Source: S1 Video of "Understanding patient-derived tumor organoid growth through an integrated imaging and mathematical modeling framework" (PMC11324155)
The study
The authors grow organoids from the colorectal tumours of three patients (UK, UP and US) in a 3D extracellular matrix gel, image them over days, and use neural-network image analysis and mathematical models to study how individual organoids change in size.

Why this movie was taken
It is a close view of cells inside an organoid of the US line (colon tumour, stage 2), alongside the lower-resolution size measurements. The cells carry H2B-GFP, introduced by lentivirus; it labels histone H2B, so green marks the chromatin in each nucleus. No drug treatment is mentioned for this movie. Single panel, one middle Z plane only, so nuclei can move in or out of focus. Operetta high-content imaging system, 20x objective, one image every 20 min for a stated 12 h (the file has 35 frames). No clock or scale bar is visible in the first and last frames.

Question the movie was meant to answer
What do the individual nuclei and their chromatin do in a living organoid over about half a day?

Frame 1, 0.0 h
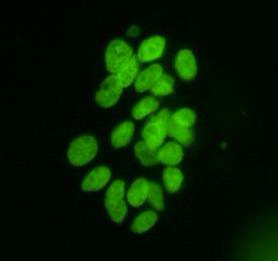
This is a small colony of colorectal cancer cells, grown from a patient's stage 2 colon tumour and held in a matrix gel that stands in for the tissue around it. In related intestinal organoids, epithelial cells adhere through lateral junctions, divide, and shed or lose dying cells, so growth reflects the balance of division and death. H2B-GFP is built into nucleosomes, so it shows DNA packing: diffuse in interphase, compact and bright in mitosis, shrunken or fragmented in apoptosis. The gaps between nuclei are therefore largely unlabelled cytoplasm, and possibly some lumen, which this marker cannot tell apart. The movie asks which of these fates individual cells take over half a day.

At the start, the roughly twenty cells in view all appear to be in interphase. Their nuclei are smooth ovals with finely mottled chromatin, and none shows a clear metaphase plate or separating chromatids. Darker patches inside several nuclei are probably nucleoli, which exclude most chromatin. Nuclear size varies, with some of the largest near one end; these cells may be in G2 or carry extra DNA, though overlap and focal depth also matter. A small, dim round body at that end could be an apoptotic remnant or the tip of an out-of-plane nucleus.

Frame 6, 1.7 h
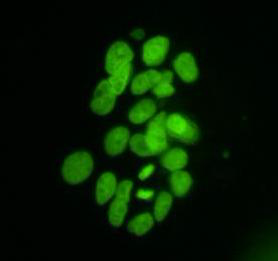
One cell toward the lower end of the colony has gone through mitosis, giving the first direct evidence of growth by division. Its nucleus was still a smooth oval at 1.0 h. By 1.3 h its chromatin had condensed into a bright metaphase plate seen edge-on, with chromosome arms fringing its edges. By 1.7 h two compact chromatin masses had separated, putting the cell in late anaphase or telophase. Nuclear envelope breakdown and chromosome alignment therefore fit within about 20 minutes, and segregation began within the next 20. Cohesin cleavage after the spindle checkpoint is satisfied, followed by microtubule pulling, would explain this separation. No chromatin bridge or lagging chromosome is resolved in this plane.

The spindle, unlabelled here, must have lain roughly across the plate, so the daughters part nearly within the image plane. The other nuclei remain in interphase while shifting slightly. The dividing nucleus was not among the largest, so nuclear size alone was a weak guide to G2.

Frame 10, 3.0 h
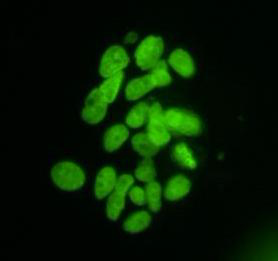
The first division has produced two interphase nuclei, and a second cell is now in early-to-mid mitosis. The separated chromatin masses had already become smoother and dimmer by 2.0 h, and both daughters are rounded nuclei by 2.3 h. Exit from mitosis, when CDK1 activity falls, would allow the envelope to re-form and imported proteins to swell the nucleus, spreading the same H2B over more volume. The daughter nearer the colony's middle looks larger and fainter than its sister; tilt or focal depth could explain this as well as unequal expansion.

At the colony edge, a nucleus that was smooth and oval at 2.3 h grew rounder and about a fifth larger in profile by 2.7 h. By 3.0 h its chromatin is a bright, clumpy band less than twice as long as wide. This best fits late prometaphase, with chromosomes still gathering on the spindle, or a metaphase plate tilted to the image, since the first cell's edge-on plate was much thinner. Early apoptotic condensation is less likely but not excluded until the chromosomes part or the mass fragments.

The uppermost nucleus also broadens, its profile growing by about a quarter between 1.7 and 2.7 h without condensing. Turning, rising further into the focal plane or true swelling could each explain that.

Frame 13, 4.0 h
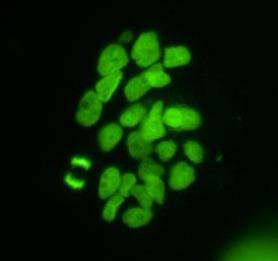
Two more cells have divided, so growth by division is now well supported. The edge cell suspected of prometaphase at 3.0 h had two parted chromatid sets by 3.3 h, which rules out apoptosis. Its daughters became smoother and dimmer by 3.7 h and are rounded nuclei now, as chromatin decondenses and envelopes presumably re-form.

On the opposite edge, a large, isolated nucleus was still smooth at 3.3 h. By 3.7 h its chromosomes were condensed and scattered around a ragged mass, as in prometaphase; by 4.0 h they form two curved, facing plates in anaphase. The curvature fits kinetochores leading toward the poles while arms trail. Despite the scattered chromosomes, no laggard is resolved, so the spindle probably captured them all before cohesin cleavage. This nucleus was among the largest, unlike the first to divide.

The second spindle pointed roughly across the colony edge and the third more nearly along it, so division orientation varies here.

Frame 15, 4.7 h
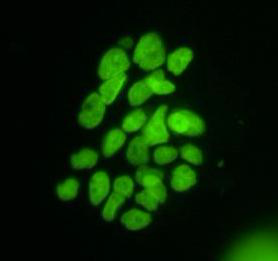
The third dividing cell has completed chromosome segregation and its daughters are returning to interphase, with no new mitosis in view. The two anaphase plates of 4.0 h had already become compact, much dimmer nuclei by 4.3 h, and by 4.7 h they are larger still, with slightly indented outlines. The fastest decondensation therefore falls within about 20 minutes of anaphase, followed by slower swelling, presumably as envelopes re-form and nuclear import resumes.

The sister nuclei also move apart, their spacing growing about 1.6-fold in 40 minutes, and the outer one shifts farther from the colony. Spindle elongation probably contributed early; later separation more likely reflects cytokinesis and daughter cells re-spreading, though the membrane is unlabelled. A neighbouring interphase nucleus also shifts outward, so the cells may be rearranging around the daughters.

Near the lower end, a long, bent profile that was already pinched at 4.0 h resolves into two touching nuclei. Neither condensed, so two neighbours sliding apart fit better than a division. The new bright patch among the nuclei beside them is likewise best read as overlap, not condensation. No nucleus has clearly fragmented, so division remains the only fate seen.

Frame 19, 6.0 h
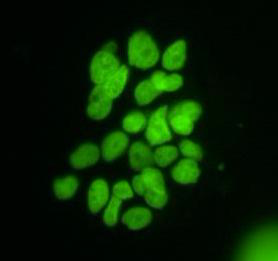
The colony is between divisions and is now rearranging: no nucleus shows condensed or separating chromosomes, yet neighbours change position relative to one another. On one flank, a bright round patch within a large oval outline gradually emerges by 6.0 h as one lobe of a two-lobed profile. Two interphase nuclei at different depths, sliding apart, best explain this, because overlap sums their H2B-GFP signal. Near the upper end, three nuclei instead pack more tightly, the lowest moving up and inward while the uppermost shifts outward. These opposing paths rule out simple stage drift. Actomyosin tension and junction remodelling, perhaps with crowding from new daughters, probably drive the movement, though nuclei could also move within stationary cells.

Near the third division, one flank nucleus, probably a daughter, becomes larger, smoother and dimmer, consistent with continued swelling in early G1. The small dim body at the upper end persists without fragmenting, so apoptosis remains unproven.

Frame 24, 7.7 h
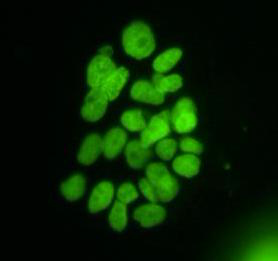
The colony stays in interphase and keeps remodelling: no nucleus condenses or divides, while neighbours turn and change places. The uppermost large nucleus rounds up and moves outward as the smaller one beside it swings from upright to oblique and moves inward. On the opposite flank, the two outer nuclei shift back toward the colony, and one turns upright until it meets its neighbour. Such opposed, gradual paths suggest cells pulling on shared junctions or re-spreading, with cytoskeletal forces on the nuclear envelope probably turning nuclei too.

Overlaps also change. Below the upper group, the bright overlap shrinks, exposing a dim nucleus behind, whereas the two-lobed flank pair slides back into a stack with a bright overlap, so its earlier separation was temporary. The central angular profile lengthens and brightens on one side, through deformation or a second nucleus beneath it.

Three divisions by 4 h followed by none fits unsynchronised cycling in a small colony. The dim upper body still does not fragment, so death remains unproven.

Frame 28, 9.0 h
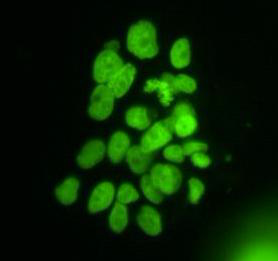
Division has resumed: one cell has completed nuclear division and another is in mitosis. On the flank, the fourth dividing cell's nucleus was still smooth and rounded at 8.0 h. By 8.3 h its chromosomes were condensed and ragged, as in prometaphase, and by 8.7 h two compact sets had separated, so the spindle checkpoint was satisfied within about 40 minutes. By 9.0 h the daughter chromatin is dimmer and the sisters have nearly doubled their spacing in 20 minutes, a larger step than after the third division, which suggests anaphase elongation followed by cytokinesis and re-spreading.

Below the upper group, another nucleus became lobed and deeply notched by 8.7 h without obvious condensation; microtubules or neighbours may have been indenting its envelope. By 9.0 h its chromosomes form a bright, sharply bent band with fringed edges. This could be an unfinished or tilted metaphase plate, or a multipolar spindle, as has been recorded in colorectal tumour organoids (PMC8346364). The number of chromatid sets at anaphase would help distinguish them.

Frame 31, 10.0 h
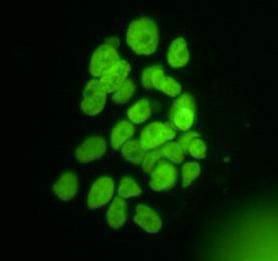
The fifth dividing cell has resolved its bent chromosome band into two nuclei, with no third chromatin set visible, so the 9.0 h shape was most likely an unfinished metaphase alignment rather than a multipolar spindle. Its chromosomes formed a straight plate by 9.3 h. By 9.7 h, smooth daughter nuclei lay on opposite sides of the former plate, one beside the upper group and the other against two neighbours, so anaphase and early decondensation fit within about 20 minutes. Those neighbours edged outward at metaphase and then moved back, possibly responding to mitotic rounding and its release.

The fourth division's daughters enlarge as they re-enter interphase, but their separation partly reverses: the spacing held until 9.3 h, then fell by about a fifth by 9.7 h. The lower sister, stretched at 9.3 h, shortens over the same time. Post-mitotic re-spreading against neighbours probably explains both. Central nuclei also crowd together, closing gaps, while the lowest nucleus gains a notch without condensing.

One upper-group nucleus shows coarse chromatin, but it was already this coarse at 8.7 h, and a new daughter of the fifth division now overlaps it and adds signal. A textured interphase nucleus therefore fits better than early prophase. No cell death is evident.

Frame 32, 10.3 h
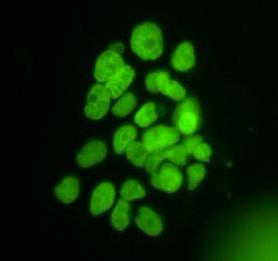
The colony is back in interphase and its newest cells are re-spreading. The dim nucleus below the upper group, probably a daughter of the fifth division, pulls clear of its neighbours and opens a gap, moving about a third of a nuclear length beyond the drift shared by the whole field. It looks sharper and more oval, consistent with early G1 re-spreading, while its sister stays pressed against its neighbours.

Its departure removes an overlap from the upper-group nucleus with coarse, almost thread-like chromatin, and the texture persists, so summed signal was not its cause. It is no coarser than at 8.7 h, however, and several neighbours vary as much inside. The nuclear outline also stays intact, whereas earlier cells went from smooth nuclei to scattered chromosomes or a plate within about 20 minutes. Stable interphase texture, perhaps heterochromatin and nucleoli, therefore fits better than prophase, though late G2 cannot be excluded.

The outer upper nucleus loses its narrowed end and becomes a broad oval, perhaps by relaxing or turning. No new division or fragmentation is visible.

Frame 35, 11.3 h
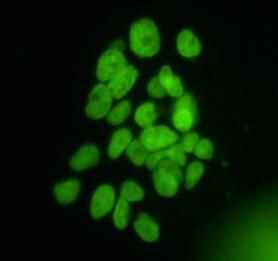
The colony is spreading at its margins without dividing: no nucleus forms a plate or fragments. Its outline widens by about 4% in this hour, because the small upper nucleus, the lowest nucleus and a side nucleus move outward in different directions while the central nuclei stay packed. The small upper nucleus turns and travels nearly half its own length, moving in every interval. These opposed movements exceed shared drift and suggest junctional remodelling, or traction on the matrix.

On the opposite flank, a bent profile resolves by 11.0 h into two crossing nuclei, bright only where their H2B-GFP overlaps, while the probable fifth-division daughter beside them is more exposed. Its likely sister, in the gap below the upper group, narrows and moves farther away, so post-mitotic re-spreading may be continuing. Below the packed centre, a rounded profile lengthens into a stack as one nucleus slides over another.

The coarse upper-group nucleus keeps its outline and texture through 11.0 h, as expected of textured interphase chromatin. Its softer look at 11.3 h comes as the whole field turns dimmer and less sharp, so it is not evidence of decondensation.

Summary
This small colony of colorectal cancer cells grows by unsynchronised division while its cells continually rearrange. H2B-GFP reports chromatin: diffuse in interphase, compact in mitosis, and diffuse again as daughter nuclei re-form. The colony starts with roughly twenty interphase nuclei at 0.0 h. Five cells then divide, with chromatid sets or daughter nuclei separated by 1.7, 3.3, 4.0, 8.7 and 9.7 h. No mitosis is seen from 4.7 to 8.0 h, as can happen by chance in so few cells. Visible condensation to chromosome separation takes roughly 20–40 minutes, and daughter chromatin dims within about 20 minutes of anaphase as the nuclei begin to swell; the third division's daughters roughly double their profiles by 6.0 h. Presumably, the spindle captures chromosomes, cohesin cleavage releases them, and envelopes re-form around the sets. Between divisions, nuclei turn, slide over one another and move in opposing directions, probably through actomyosin tension and changing junctions. By 11.0 h the colony's outline and the area its nuclei cover have each grown by roughly a quarter, so it is wider but about as densely packed. All nuclei in view then appear to be in interphase, and no death is evident.

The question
Most nuclei remain in interphase while shifting, turning and overlapping; a minority complete mitosis. The movie answers this partly. Mitosis is clear: the 1.3 and 1.7 h frames show a plate then separated chromatids, 3.0–3.3 h show a condensed band then separation, and 4.0 h shows paired anaphase plates. Frames from 8.3–8.7 and 9.0–9.7 h show two more divisions. Rearrangement is clear across 6.0, 10.0 and 11.3 h. Death is not established, because the dim upper body never visibly fragments. One plane cannot give division or death rates, 20-minute sampling blurs mitotic timing, and H2B-GFP cannot show membranes or lumen. Thirty-five frames cover about 11.3 h.

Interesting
Sister nuclei behave differently after division. The third pair's spacing grows about 1.7-fold and stays wide to 6.0 h, the fourth nearly doubles then partly closes, the fifth is still parting at 11.3 h, and the first and second pairs stay close. In mouse intestinal organoids about 30% of sisters lose contact after cytokinesis, and Apc mutation abolishes this (PMC5702049); elsewhere neighbours wedge between dividing daughters (PMC6023609). Whether these tumour cells truly lose contact is unknown; confidence is moderate for the motion, low for the cause. Membrane and E-cadherin reporters in 3D, with myosin inhibition started after cytokinesis, would test it.

The uppermost nucleus enlarges about 1.7-fold in profile between 0.3 and 5.3 h, then holds steady and does not divide, while smaller nuclei divide. Its total H2B-GFP in the plane also rises by about half. It may be growing through S phase and G2, becoming polyploid, or flattening and rising into focus; confidence is high for the enlargement, low for the cause. Volumetric H2B-GFP, a FUCCI reporter and chromosome FISH would separate these.

One upper-group nucleus keeps coarse, thread-like chromatin for hours without entering mitosis. Coarse chromatin alone is therefore a poor sign of prophase here; nuclear envelope and cyclin B1 reporters would mark mitotic entry directly.

